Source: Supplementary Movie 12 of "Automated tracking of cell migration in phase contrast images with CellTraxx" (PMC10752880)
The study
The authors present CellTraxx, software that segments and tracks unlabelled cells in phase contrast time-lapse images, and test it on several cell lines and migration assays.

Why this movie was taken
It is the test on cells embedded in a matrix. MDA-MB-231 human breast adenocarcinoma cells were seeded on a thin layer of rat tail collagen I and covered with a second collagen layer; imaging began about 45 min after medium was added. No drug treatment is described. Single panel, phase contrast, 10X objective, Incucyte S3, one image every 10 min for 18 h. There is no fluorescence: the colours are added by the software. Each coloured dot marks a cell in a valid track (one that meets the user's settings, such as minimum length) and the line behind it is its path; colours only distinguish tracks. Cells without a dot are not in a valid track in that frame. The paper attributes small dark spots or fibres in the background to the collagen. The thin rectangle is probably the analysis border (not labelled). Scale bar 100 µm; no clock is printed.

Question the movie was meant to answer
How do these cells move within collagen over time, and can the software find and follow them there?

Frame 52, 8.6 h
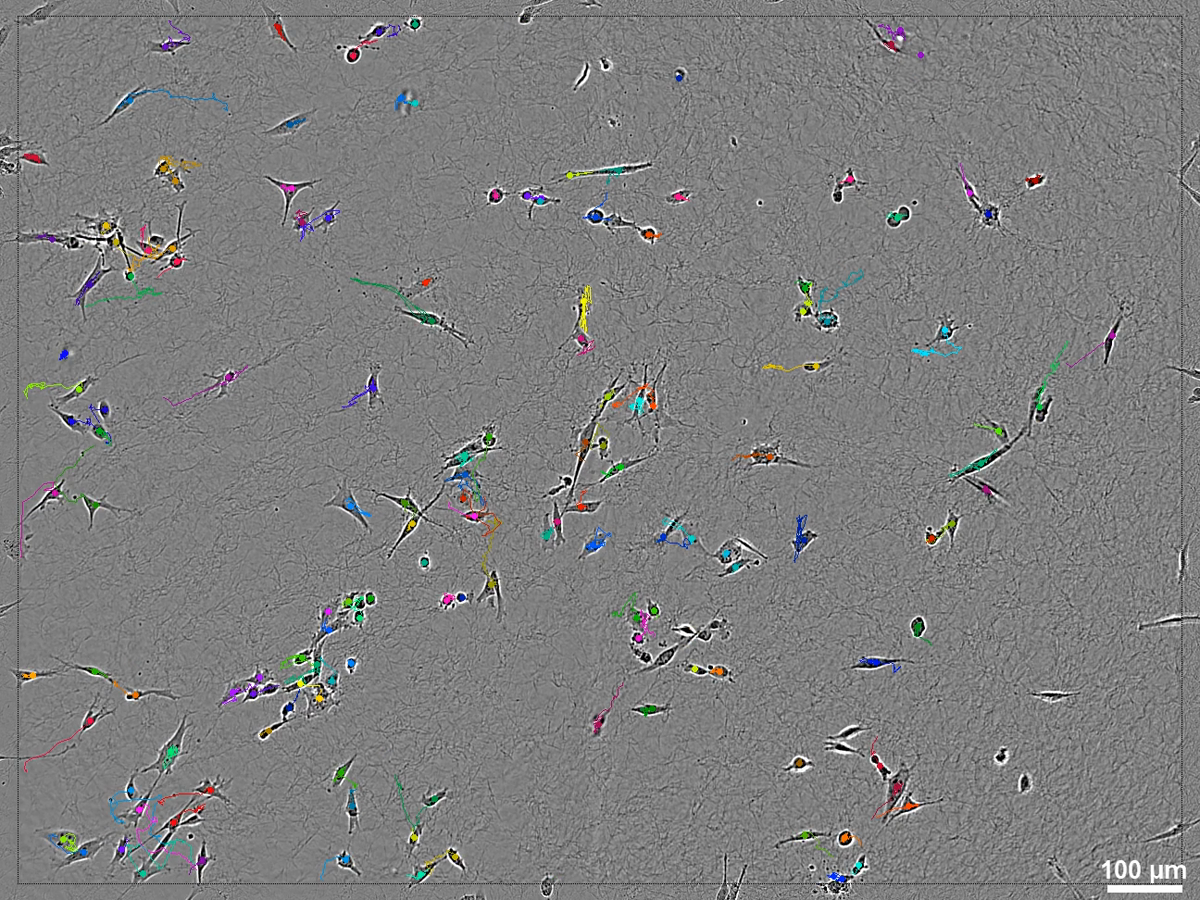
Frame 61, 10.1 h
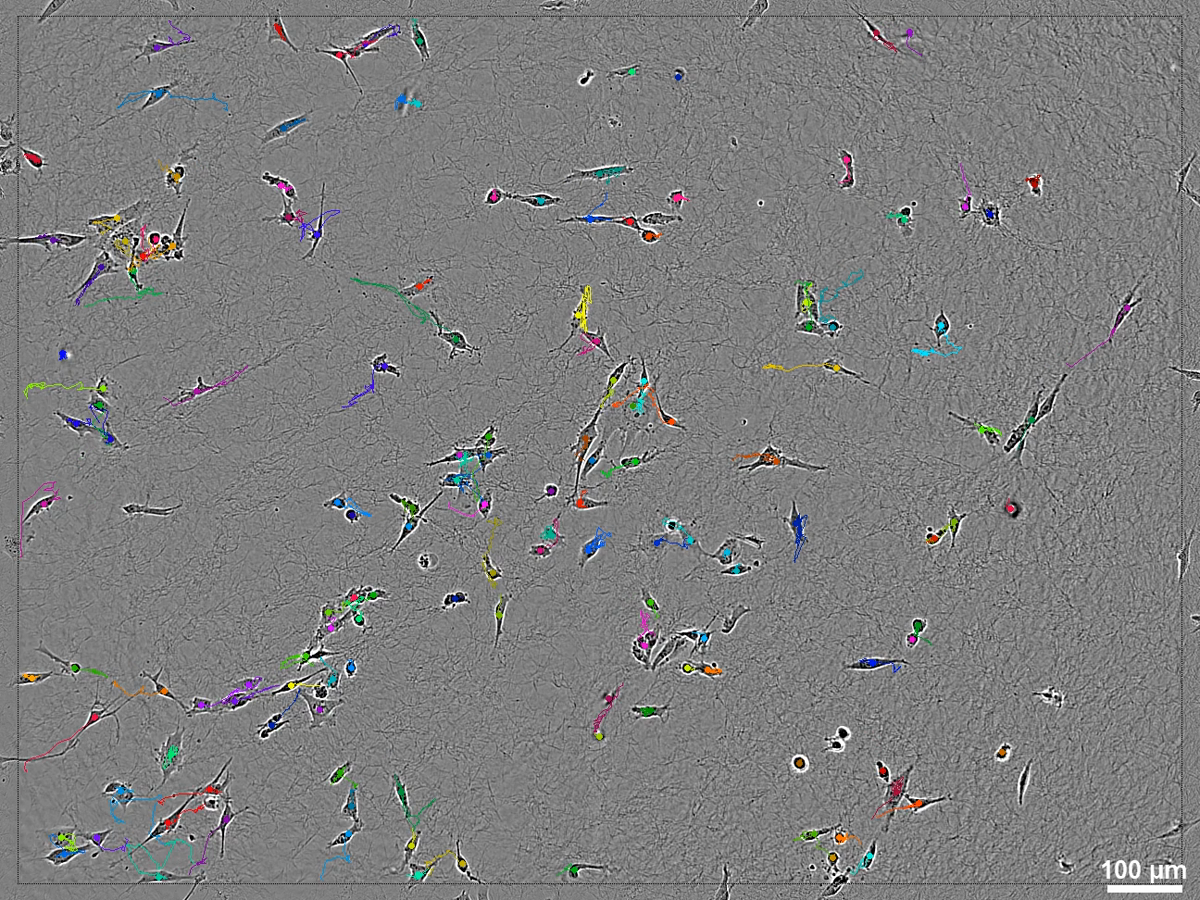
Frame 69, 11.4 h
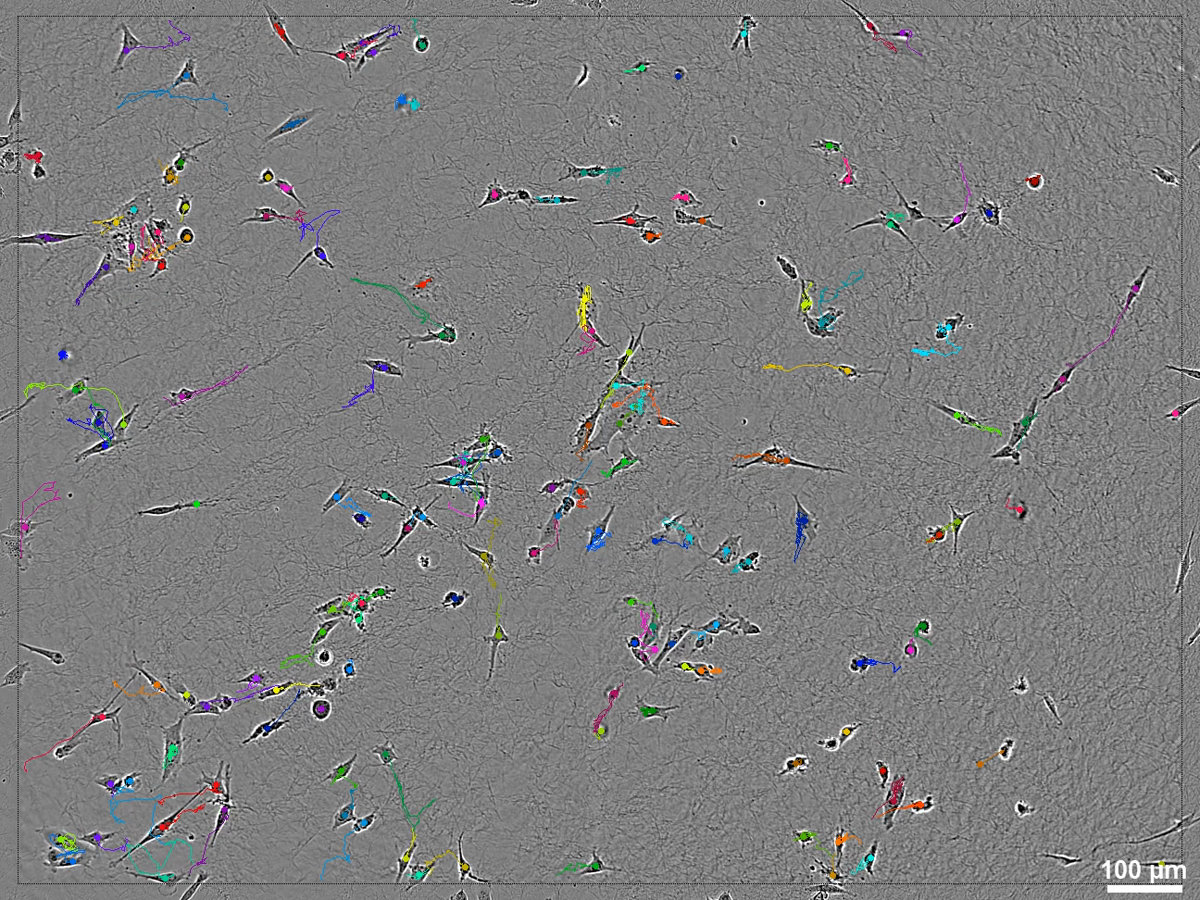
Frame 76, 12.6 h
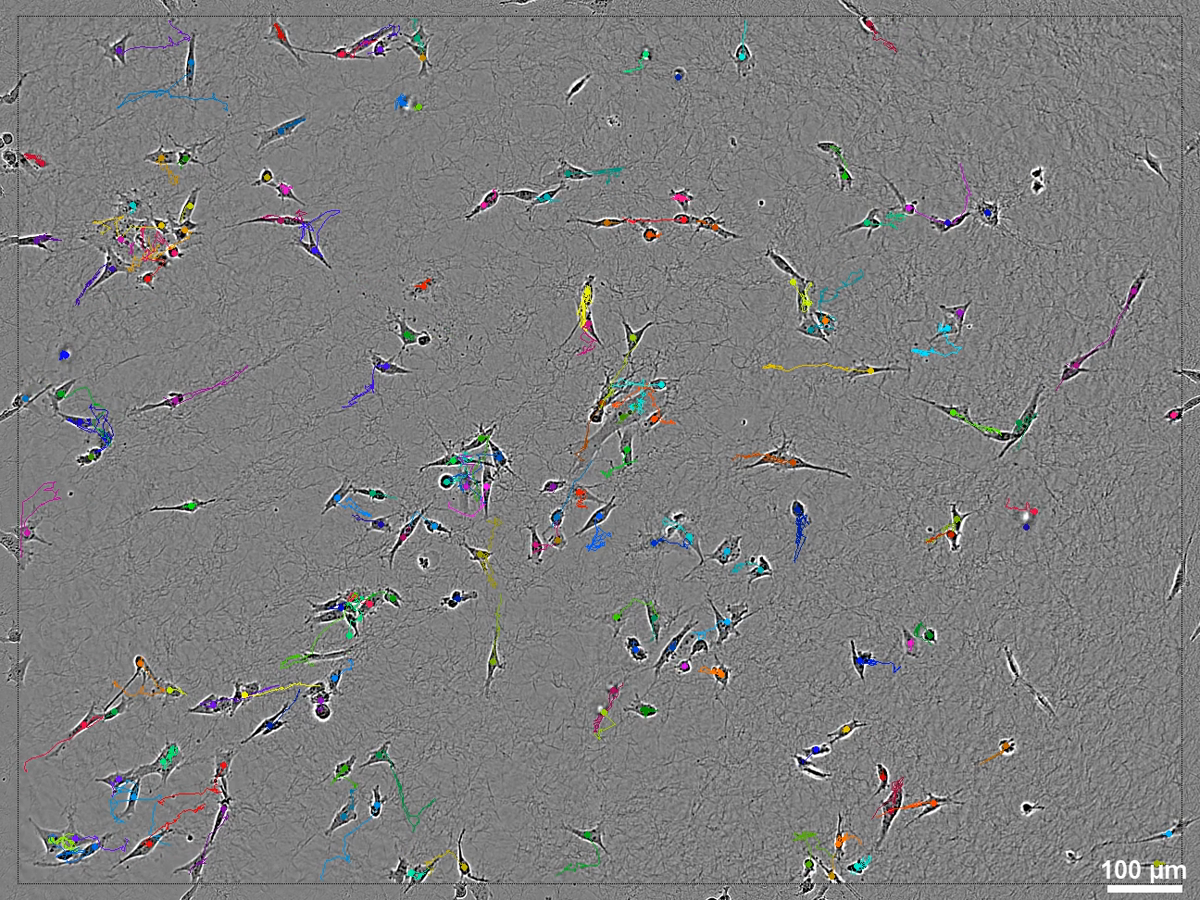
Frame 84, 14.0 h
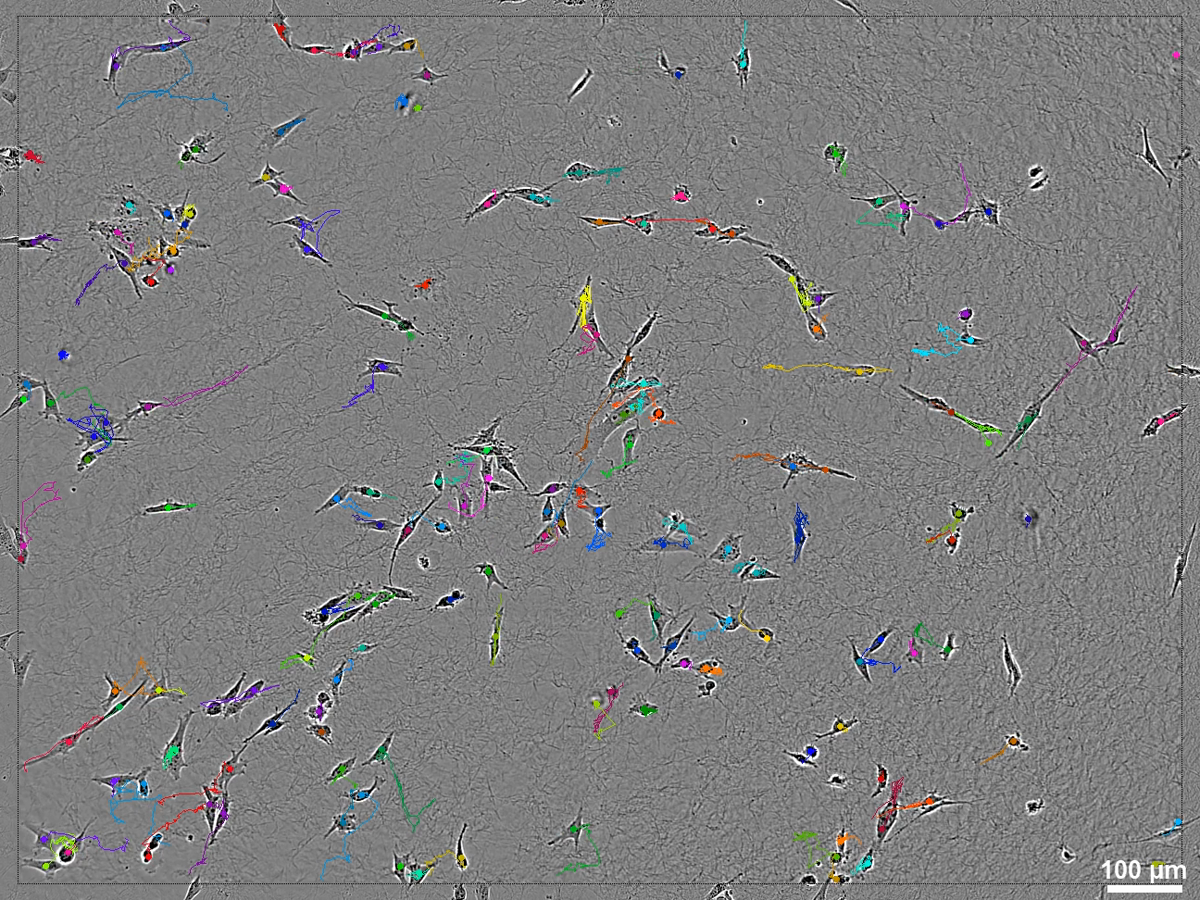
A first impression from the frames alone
Sisters crawl apart on one line, turn back within the same period, meet and exchange places. Seen: a cell divides near 7.4 h. Its daughters separate along one line to about 145 µm by about 13.0 h, both turn back, meet end to end near 15.3 h and slide past each other by about 16 h. They still lie together at 18.0 h. Inference: a shared collagen track explains the common line, but not why both reverse at about the same time. A tension-bearing fibre, a persistent thin cell-cell tether or a soluble or mechanical cue between sisters could pull or steer them back. Independent reversals that happen to coincide remain the simplest alternative. The exchange of places argues against strong contact inhibition of locomotion on this line.

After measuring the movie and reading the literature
Sister cancer cells part, backtrack and meet again
In one pair of sister breast cancer cells in collagen, the two crawled apart along one line, turned back along their own paths, met near where they were born and swapped ends; reuse of a path already travelled is the simplest explanation, but it was not tested, and no visible thread or pulled fibre was found between them.

The cause of this event is not tested: one pair showed the full sequence, out of 28 candidate divisions in this movie, and an axis-matched comparison of sisters with strangers was not possible.

What is seen is sound. A cell divides at 7.3 h. Its daughters move apart along one near-vertical line to 150 µm between nuclei at 12.8 h, turn back, come together and exchange ends by about 16.2 h. The stage is steady, and the colour change in the upper track is a segmentation split of a single cell. The journeys were not mirror images: the upper cell stopped by 10.7 h and waited about 2.5 h, while the lower kept going until 12.3 h. The lower cell pushed a process back up its path from about 12.2 h, the upper began its own at about 12.8-13.2 h, and both bodies let go at 13.5-13.8 h. The ends met at about 14.2-14.5 h, an hour earlier than first reported. Afterwards the cells stayed side by side, so contact inhibition is left open.

Was something pulling them? Collagen near the pair moved at most 0.8 µm at release, within field noise, although the measurement recovers a synthetic shift and finds larger movements beside other cells. No line spanned the gap more darkly than before division. But the strip under the cells was poorly measured, and a faint tether could hide among ordinary fibres.

Path reuse is the simplest explanation. The parent had crawled down this line, and each daughter retraced its own trail. Reversals occur in 156 of 379 tracks, and neighbours do not reverse together more often than chance (p=0.54). Three results sit less easily with it: only 11 of 122 long excursions came most of the way back, only 1 of 1009 widely spaced pairs reunited within 30 µm, and the two bodies let go within two frames. The first is a lower limit and the second is not axis-matched, so they lower confidence, to about 65%, without favouring a particular rival. On plastic the sequence was seen in 0 of 12 candidate divisions, a weak control.

The source paper already says many cells in this movie moved back and forth on their own tracks or followed others, and Fig. 5d plots tracks here. Footprint-guided retracing (PMC8257581) and walk-past on lines (PMC5161303) are known. What remains is one pair that did these things together, chosen afterwards: a new case of known behaviour.

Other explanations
1) Short-range or soluble sensing between sisters; about 12%. For: the lower cell's new process grows toward the sister, the upper answers within an hour, bodies release within two frames; wide reunion is rare otherwise. Against: retracing predicts the same shape; no excess of paired reversals field-wide. No sister-specific test was possible.
2) Obstacle at each end, each cell turning alone; about 10%. The lower cell stalls near fibres at y~665-690 and the upper at a fork of its protrusions. Not tested.
3) Tension-bearing collagen fibre; about 6%. For: near-simultaneous release; small local shifts exist (up to 0.48 px f82-83, 0.59 px = 0.8 µm f82-84, and 0.86 px with a mean of 0.2 px along the axis over f70-81; one patch beside the axis moved 0.5 px at f83). Against: these are within what the field gives (99th percentile 0.48, 0.59 and 0.96 px for the same intervals); a synthetic 2-px shift is recovered and 1.2-2.7 px is found elsewhere. Limit: the strip under the cells was masked or gave low match scores, so the fibre line itself was only partly measured.
4) Thin persistent tether; about 6%. For: the gap between tips at f79-82 is only about 40-55 µm. Against: darkest path across the gap 114.0 at f79-82 against 115.6 before division and 104.8 with a real process at f58-62; the lower cell's upward process is new growth, not a leftover bridge. Limit: ordinary fibres in side boxes read 106-110, so a faint tether could be missed.
5) Tracker or stage artefact; under 1%.
Contact inhibition: one exchange followed by staying side by side does not settle its strength.

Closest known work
Nearest: PMC10752880 (source, opened): same movie; says many cells retrace their own tracks or follow others. Left as new: that one separated sister pair did so within the same hour, met and exchanged ends.
PMC8257581 (opened): single MDCK cells on 1D lines oscillate because footprints attract them back to visited ground. Same: reversal at the edge of visited territory and retracing. Differs: epithelial cells on printed fibronectin, isolated, no sisters meeting.
PMC5161303 (opened): head-on outcomes on lines (reversal, sticking, walk-past, chaining); walk-past 1.6% in neural crest; cites walk-past of metastatic MDA-MB-231 on stripes (its ref. 22, not opened). Same: cells passing on a line. Differs: model and printed stripes, no sisters.
PMC7985374 (opened): MDA-MB-231 doublets that stay joined after division in microchannels. Same: cell line and sister pairs. Differs: separating pairs are not analysed.
PMC3773336 (opening only): 1D collision assay for contact inhibition.
PMC5702049 (opening only): sisters in intestinal organoids stay together or part; not migration in collagen.

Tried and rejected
Rejected: identity swap of the upper cell at f81-83, a segmentation split; stage or global event at the turn.
Came out negative, with limits: collagen recoil at release, none beyond field noise (patches in a check under cells or track lines had low match scores and were not used); tether line; space-time clustering of reversals at 100, 150 or 200 µm.
Not conclusive: sister survey, 28 candidate divisions viewed, some of which were rounded cells that did not divide; automatic tip search, too fragmentary, so tip positions are by eye; distance-matched pairs, not matched for axis or kinship; Movie 7.
Not run: sister against non-sister on the same axis, membrane or collagen imaging, laser cut; a blind count of tracks reused by later cells.

